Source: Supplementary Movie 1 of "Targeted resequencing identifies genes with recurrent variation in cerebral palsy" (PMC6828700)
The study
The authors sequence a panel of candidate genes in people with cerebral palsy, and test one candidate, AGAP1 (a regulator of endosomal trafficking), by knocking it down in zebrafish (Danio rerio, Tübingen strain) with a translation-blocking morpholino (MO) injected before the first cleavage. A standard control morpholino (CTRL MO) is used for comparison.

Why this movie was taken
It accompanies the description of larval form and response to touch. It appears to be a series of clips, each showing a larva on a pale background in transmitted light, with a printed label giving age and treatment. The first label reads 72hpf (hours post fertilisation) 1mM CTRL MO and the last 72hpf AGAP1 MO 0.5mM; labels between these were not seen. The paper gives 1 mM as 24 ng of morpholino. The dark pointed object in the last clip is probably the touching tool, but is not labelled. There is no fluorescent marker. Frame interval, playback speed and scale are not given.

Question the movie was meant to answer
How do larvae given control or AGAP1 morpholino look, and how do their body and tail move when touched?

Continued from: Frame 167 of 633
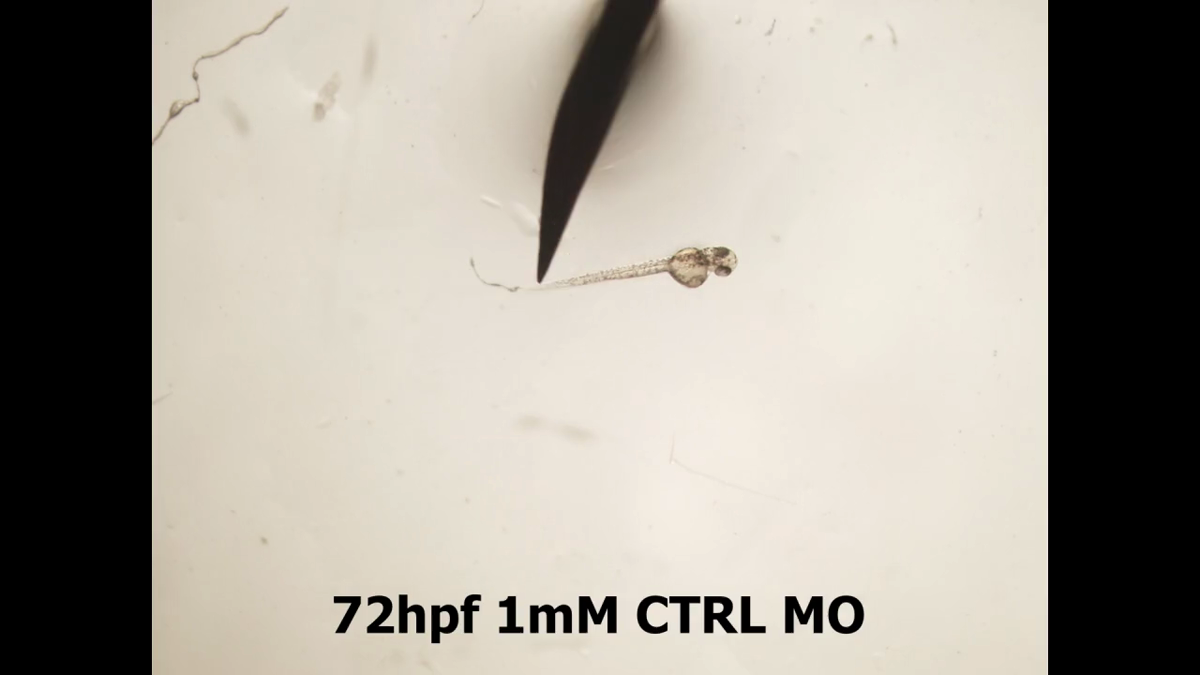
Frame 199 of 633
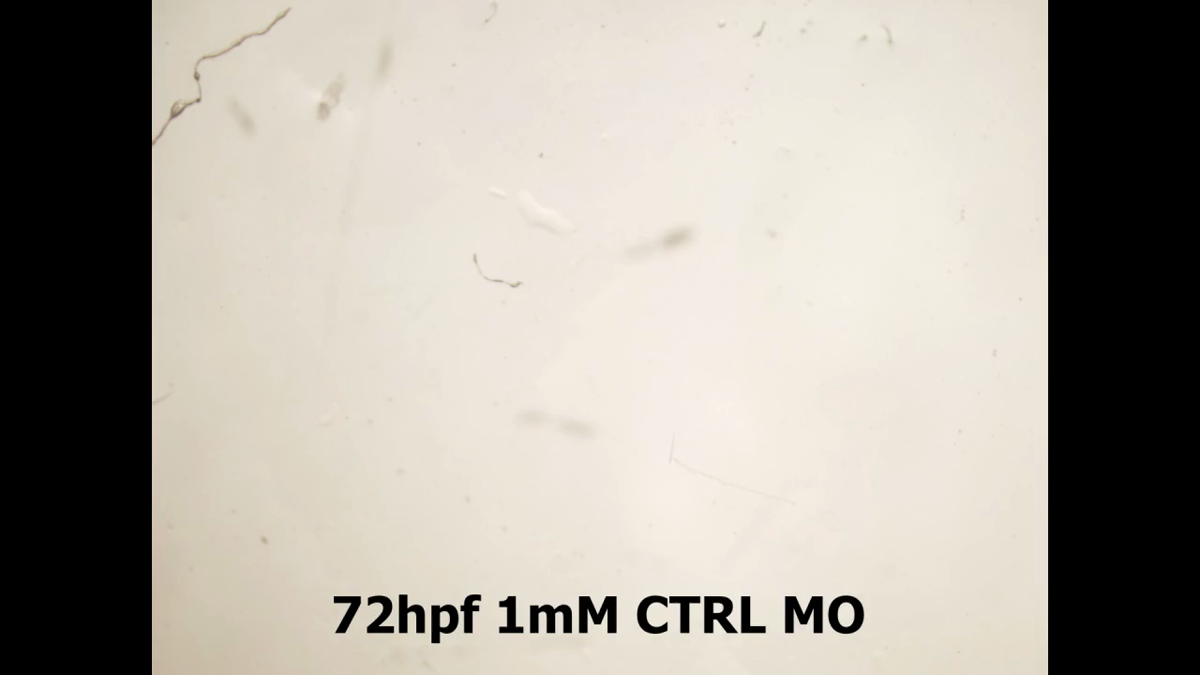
The control larva escapes once its tail is pressed, so its touch circuit works from skin to muscle. The tool first crosses the end of the tail and the head end pivots slightly toward the tool's side, as expected if the tail is being levered passively. The larva then bursts away: when next seen, it is about a body length off, curved into an S and blurred by speed. It soon reaches the edge of the field, still bent, and is gone before the tool has fully withdrawn.

Travel well beyond the tool's reach, with changing body curves, requires muscle contraction. Rohon-Beard input probably recruited hindbrain escape neurons, and spinal circuits then drove alternating contractions of fast trunk muscle. It flees toward the side opposite the tool, fitting a crossed reflex, but the first bend is not captured, so a Mauthner-driven C-start cannot be confirmed. The earlier stillness therefore reflected inadequate stimulation, not weakness or paralysis.

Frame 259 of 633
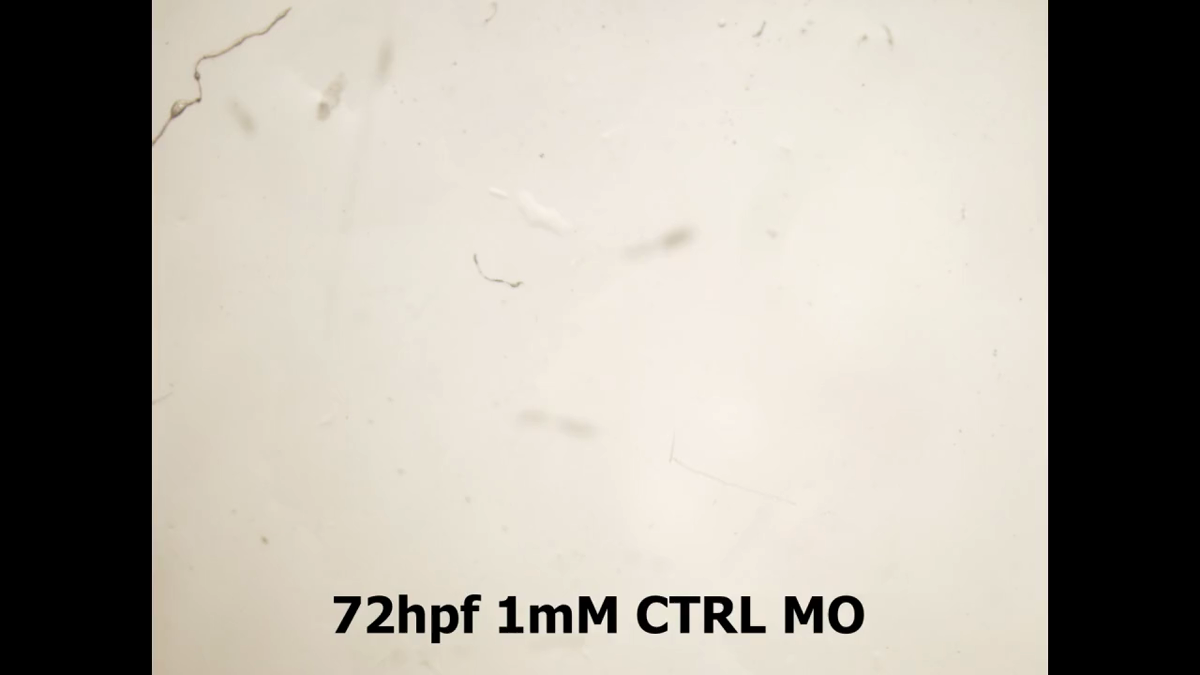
The control larva stays out of view after its escape, with neither larva nor tool in any sampled frame, so nothing more of its behaviour can be read here. The dish marks and threads hold their places, so the camera did not move; the larva's own swimming carried it out of the field. Its absence shows that it did not soon circle back, but not whether it is still swimming or has stopped just beyond the edge.

In other work, a touch at this age evokes a burst of swimming that ends by itself within a few seconds or less, as excitation of the spinal swimming circuits fades, so this larva is probably resting again. What the clip leaves for comparison is that pressing the tail of a control larva produces a fast swim well away from the tool. Bout duration, total distance and recovery of posture cannot be measured.

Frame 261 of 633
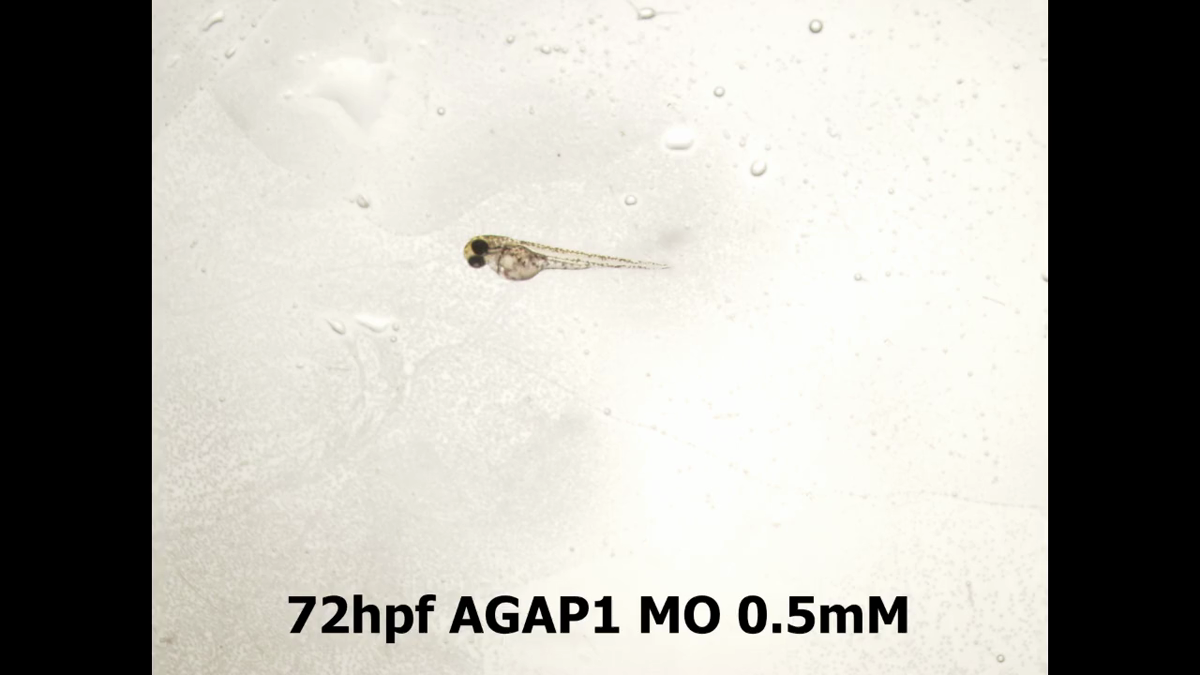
The movie now turns to a different larva, one given AGAP1 morpholino, so the differences from the last scene are between animals and not a change in one. By blocking translation of new AGAP1, the morpholino should lower the protein as embryonic neurons grow, though any protein supplied by the mother could buffer early stages. At the paper's stated conversion, 0.5 mM would be about 12 ng if the injected volume was equal, half the control load.

This larva has built a recognisable three-day body: pigmented eyes, melanophores along the trunk, and a nearly straight, tapering tail, arguing against gross axis failure. Its yolk forms a prominent rounded bulge, which could mean slower yolk use, but the larva lies partly on its side, exposing the belly more than in the control, so delay or swelling cannot be judged. No tool is in view, so its touch circuit is untested.

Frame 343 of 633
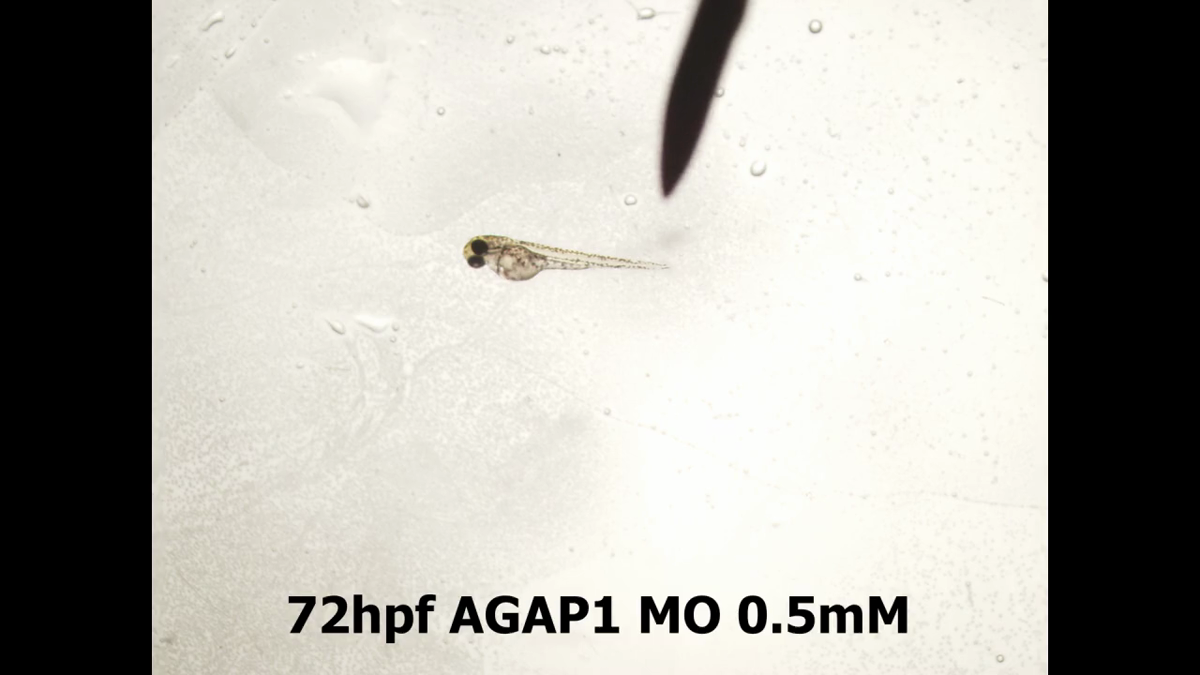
The AGAP1-morpholino larva rests throughout, with head, yolk and tail tip holding their places both before the tool appears and as it closes to about a third of a body length from the tail tip, on the dorsal side. The control larva was equally quiet at this stage, so the stillness is no sign of paralysis; at three days the spinal swimming circuit probably just lacks excitatory drive. Touch neurons in the skin have not been reached, and the tool may still be above the water.

The larva also stays partly on its side without righting itself, as the control did after its slight roll, so the pose is not evidence of a balance defect. If lower AGAP1 disturbs membrane-protein delivery in sensory or motor neurons, the deficit would have to show after contact, as a missing, weak or poorly coordinated escape compared with the control's fast swim.

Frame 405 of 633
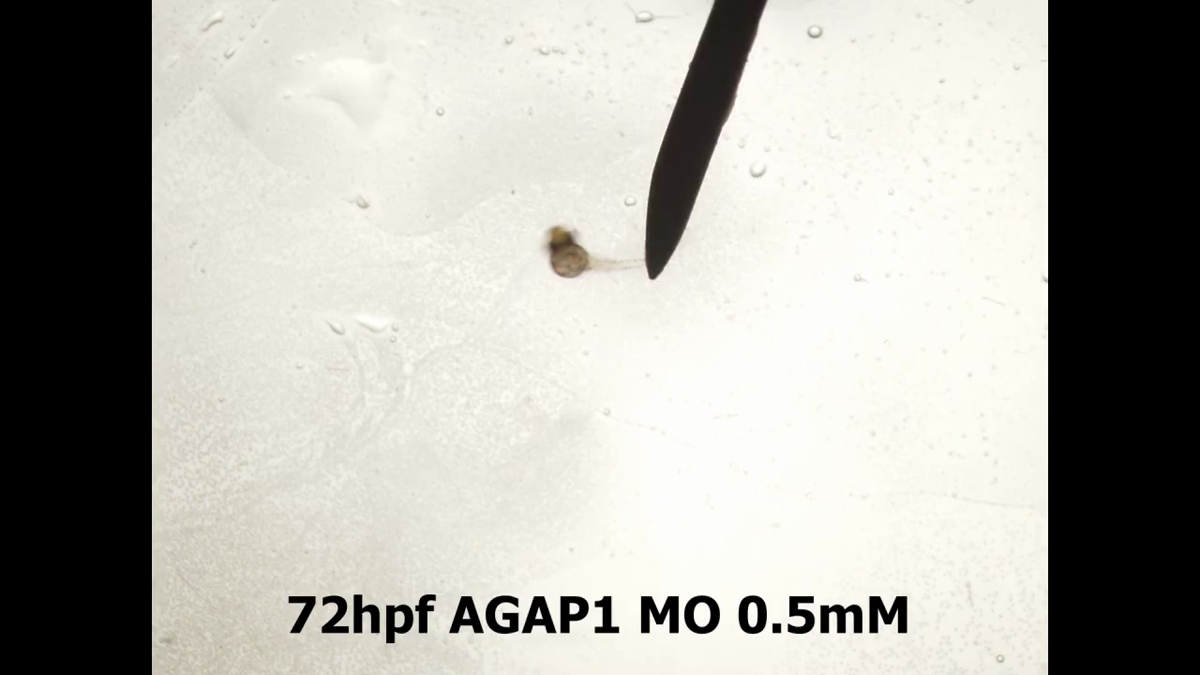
The AGAP1-morpholino larva responds to tail touch, so at least some of the route from skin sensory neurons to trunk muscle works at this dose. It stays still during the approach and as the tool reaches the end of its tail. Soon after, its head and front trunk whip round toward the tool's side, blurred by speed. The tool barely moves meanwhile, so the sharp fold must come from muscle contraction, not levering.

The larva has not travelled away, however. Its head is still moving and its body looks folded or foreshortened, while the tail remains at the tool. The control, touched in a similar place, burst off in a swim. Failure to turn the first bend into alternating, tail-driven strokes could reflect disturbed spinal coordination after AGAP1 loss, but the tool may simply be pinning the tail. The bend toward the touched side does not show faulty crossing, because the larva was lying partly on its side and may have rolled, and the first bend may have been missed.

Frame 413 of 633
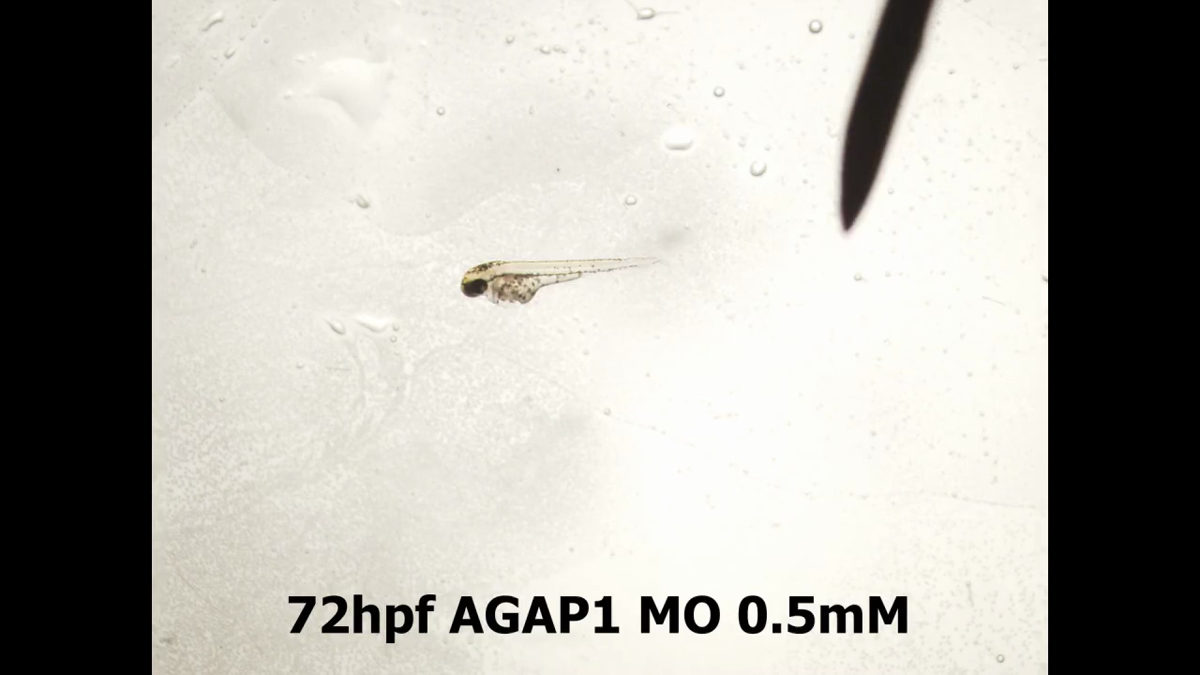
The AGAP1-morpholino larva ends its response almost where it was touched. As the tool lifts off and frees the tail, the sharp fold has already gone: the trunk is nearly straight and only the head end looks short, with both eyes facing the viewer beside the yolk. In the next view the larva lies fully extended on its side. The muscle of the bent side had therefore relaxed, or the opposite side had contracted, though recoil of the notochord could also help straighten the body. The face-on view suggests that the head was briefly pitched upward and then sank, so the head's forward shift comes mainly from this levelling out, not from a swim; the tail tip moves by less than a tenth of a body length.

With its tail freed, the larva still does not swim off as the control did, so pinning cannot explain why it stays. It could, however, have blocked strokes that ended before release. Sensory drive that is too weak or brief, or spinal circuits that fail to sustain alternation, would also fit; one animal cannot link either to AGAP1 loss.

The roll onto its side was probably passive, from sinking or from water moving as the tool left the surface, although active movement is possible. This side view shows a straight trunk axis and a substantial remaining yolk.

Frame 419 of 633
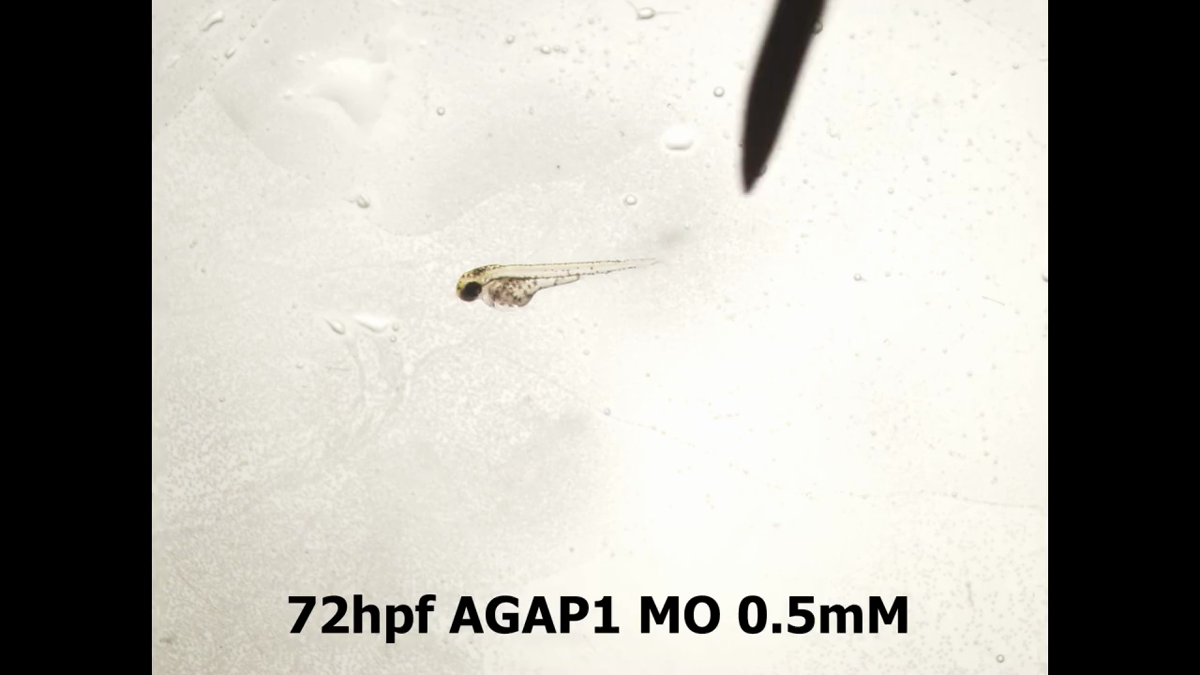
The AGAP1-morpholino larva still does not swim. It settles a little further onto its side: the eye becomes a rounder disc in side view and the head edges forward and bellyward by a few hundredths of a body length, while the tail tip barely moves and the trunk stays straight. No bend or tail stroke accompanies this shift, so it is probably passive. The larva and the returning tool change position in the same single step, so settling under gravity, water left moving by the tool's exit and a push from its return cannot be told apart by timing; the tool's distance makes a strong push less likely. Before the swim bladder inflates, a resting larva has little to hold it upright, so lying on the side still does not point to a balance defect.

The tool is now back within just over half a body length of the tail, without contact. If it touches again, the response would help show whether the earlier short bend was limited by pinning or by weak sensory drive or coordination.

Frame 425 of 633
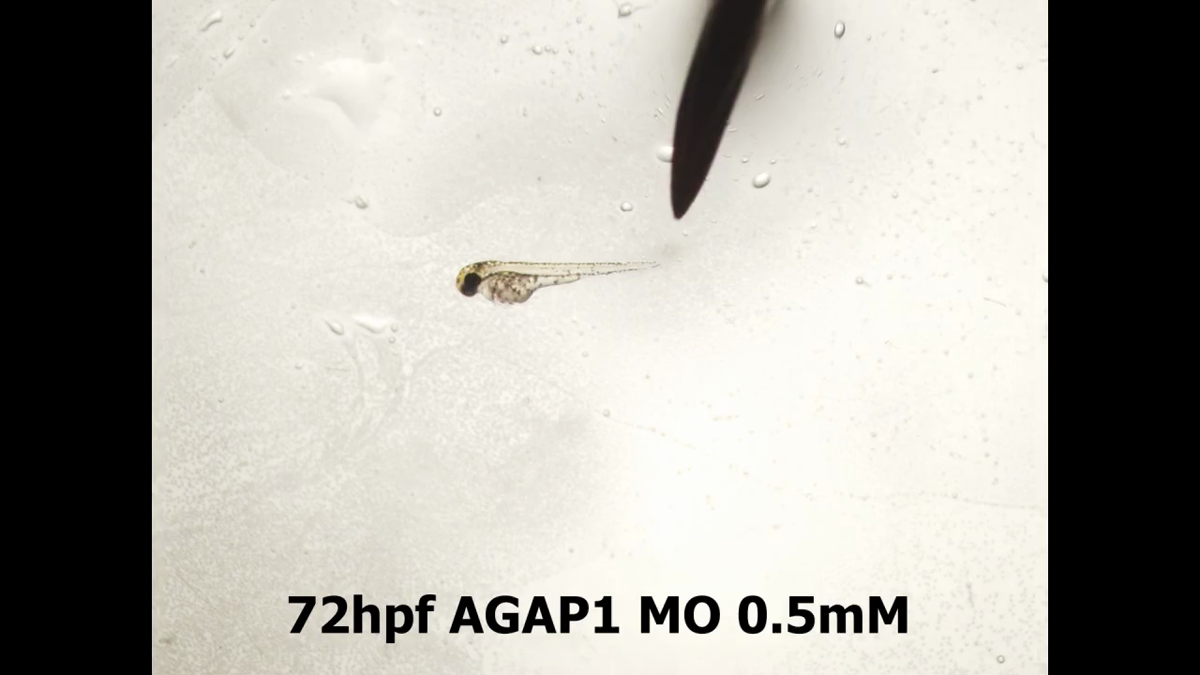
The AGAP1-morpholino larva still shows no active response, and its touch neurons have not been reached again: the tool advances to about a quarter of a body length from the tail tip, on the dorsal side, leaving a clear gap. The larva rolls partway back from its side, so that the second eye begins to show beside the first, and the whole body pivots by a few hundredths of a body length, the head edging dorsally and the tail tip ventrally while the trunk stays straight. A dark halo forms around the tool and nearby bubbles shift, so it has probably just broken the water surface. Displaced water would then explain both the roll and the pivot, much as it probably tipped the control larva; a righting movement cannot be excluded, and bending of light at the curved surface could add to the apparent shift.

If this flow reaches the lateral-line hair cells, it is too weak to trigger a visible escape. The control also ignored this stage, so the quiet does not separate the two larvae; a second contact would.

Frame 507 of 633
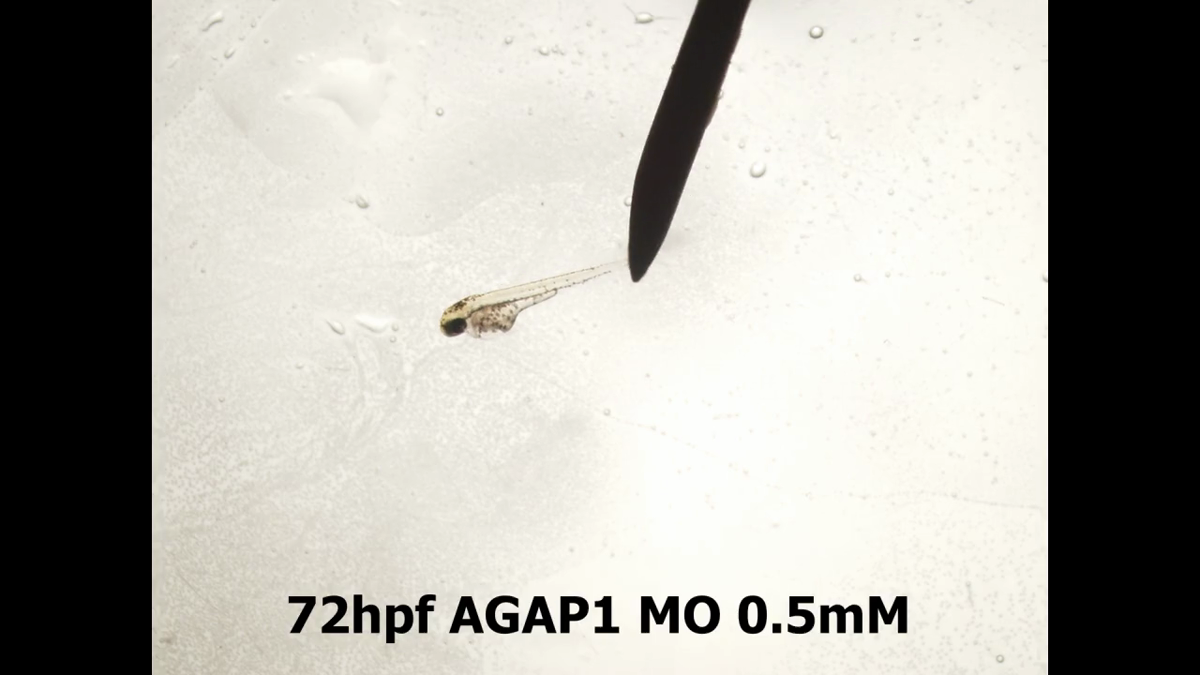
The AGAP1-morpholino larva bends strongly again but still does not swim away, so its sensory-to-muscle route can be re-excited soon after the first response. It first rolls further until both eyes show, and stays extended while the tool lies at its tail tip over several views. After the tool presses a little further across the tail, the larva is next seen sharply curled toward the tool's side. Fresh skin deformation probably brought the touch neurons to threshold.

The curl is blurred at first, then sharp but still curled while the tail remains at the tool, so it was held briefly rather than turned at once into a counter-stroke. Once the tool has gone, the tail is straight and only the front is foreshortened, with both eyes facing the viewer above the yolk. The larva then levels out smoothly onto its side near where it was touched, with no tail stroke seen. The head was probably pitched up and sank passively, so slow muscle relaxation need not be invoked. The tool returns to cross the tail tip without another visible bend.

Pinning could have limited strokes while the tail was held, but the freed larva still does not leave. Poor alternation between the two sides, or a burst that ended before release, would fit, though strokes between views may be missed and one larva cannot establish an AGAP1 effect.

